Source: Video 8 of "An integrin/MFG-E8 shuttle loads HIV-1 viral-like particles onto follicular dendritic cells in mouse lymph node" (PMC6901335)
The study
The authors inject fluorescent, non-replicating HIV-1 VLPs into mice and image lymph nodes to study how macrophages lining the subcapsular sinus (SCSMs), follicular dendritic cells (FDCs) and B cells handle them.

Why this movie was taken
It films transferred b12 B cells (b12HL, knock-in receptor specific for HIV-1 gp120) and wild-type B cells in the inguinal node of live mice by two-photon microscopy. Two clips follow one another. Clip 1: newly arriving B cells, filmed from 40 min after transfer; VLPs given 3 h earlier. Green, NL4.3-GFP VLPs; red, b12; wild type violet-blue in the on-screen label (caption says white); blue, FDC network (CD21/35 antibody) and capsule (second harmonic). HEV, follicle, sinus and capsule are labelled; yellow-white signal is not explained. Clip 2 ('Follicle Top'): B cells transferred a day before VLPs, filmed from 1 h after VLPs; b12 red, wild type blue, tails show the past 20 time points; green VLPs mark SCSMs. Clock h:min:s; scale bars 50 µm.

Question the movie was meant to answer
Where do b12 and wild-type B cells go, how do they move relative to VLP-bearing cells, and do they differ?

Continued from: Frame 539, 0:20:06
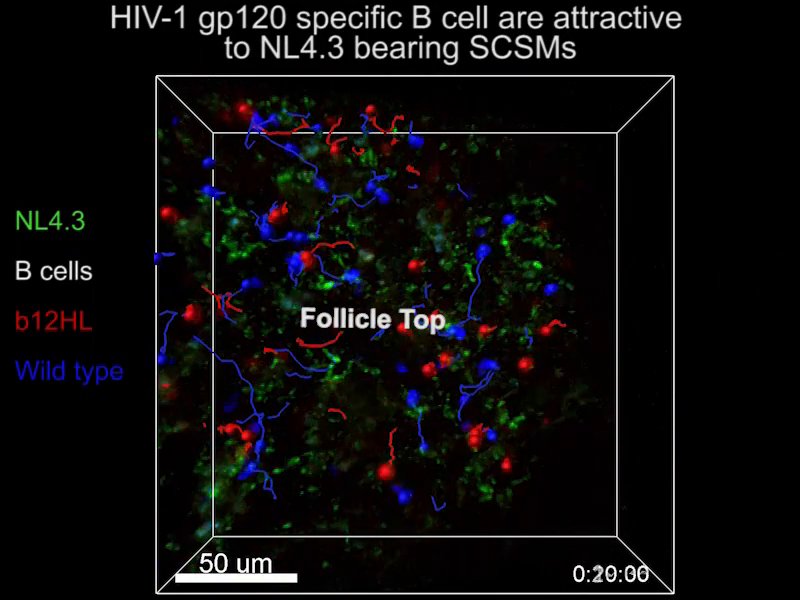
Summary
The lymph node lets sinus macrophages (SCSMs) and FDCs hold antigen while motile B cells come to it. In clip 1, VLPs line the sinus and form puncta in the follicle from the start, and most newly arrived b12 and wild-type cells lie on the HEV side. Wild-type cells reach the follicle border by about 20-30 min, and one that crosses it crawls back out by 38 min. A b12 cell is visible deep inside by 30:30, patrols until 38 min, then slows at a multichannel-bright cell, where its signal is lost around 48 min and returns. By 61 min several b12 cells hold positions in VLP-containing follicle, although another still crawls at 5-7 µm/min and one has moved between two VLP-bearing cells. Depth drift thins the sinus layer, so counts are unreliable.

In clip 2, a separate preparation with B cells already homed, both populations intermingle with VLP-bearing SCSMs at 0:00. Over 20 min, several b12 cells shift only a few micrometres near VLPs, while many wild-type cells leave 20-40 µm paths. Chemokine-guided patrol plus gp120-triggered adhesion could explain both patterns.

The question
Partly answered. Both populations home toward the follicle and approach VLP-bearing cells, so neither step requires gp120 recognition. The difference is in how far cells travel: in clip 2, the cells I could follow moved typically 2.4 µm in 5 min for b12 (24 cells) and 6.8 µm for wild type (33 cells). Both types sit equally close to VLPs in projection (about 6 µm), and b12 cells are no slower beside VLPs than away from them, so slowing is not tied to visible antigen at each moment; earlier engagement or a cell-intrinsic difference would look the same. The overlap is substantial: some b12 cells crawl 20-30 µm or leave VLP spots, and many wild-type cells are slow or pause on VLPs. The on-screen title calls the antigen-bearing cells' effect attraction, but I saw no clear directed approach from a distance; retention after chance encounter fits better. Few cells, depth projection and incomplete tracks prevent a firm comparison, and no VLP-free control is shown.

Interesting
1. The multichannel-bright follicular cells stretch, bead and break up; one that encloses a dark centre from the start falls into separate lobes by about 20 min, and another is where a b12 cell slows (38:00-61:00, with a gap around 48 min). They may be phagocytes, perhaps tingible-body macrophages, that hold antigen or merely stall passing cells. I am moderately sure of the remodelling, but their identity is a guess. Test with macrophage reporters, spectral unmixing and VLP-free nodes.

2. b12 cells sharing one receptor behave differently: some stay while others crawl away from VLPs (clip 2, 8:24-20:06), and being near VLPs does not predict which. Local antigen dose, or time since first engagement, may set the stop signal. I am fairly sure of the variation, not its cause. Test with calcium reporters, graded VLP doses, Env-negative VLPs and b12 cells in VLP-free nodes.

3. A wild-type cell overlaps a VLP-rich patch for about three minutes, then leaves most signal behind (about 15:00-20:06). This could be non-cognate, complement-receptor sampling; depth projection is equally plausible, so confidence is low. Test with CD21/35-deficient B cells, higher axial resolution and sorting for VLP uptake.

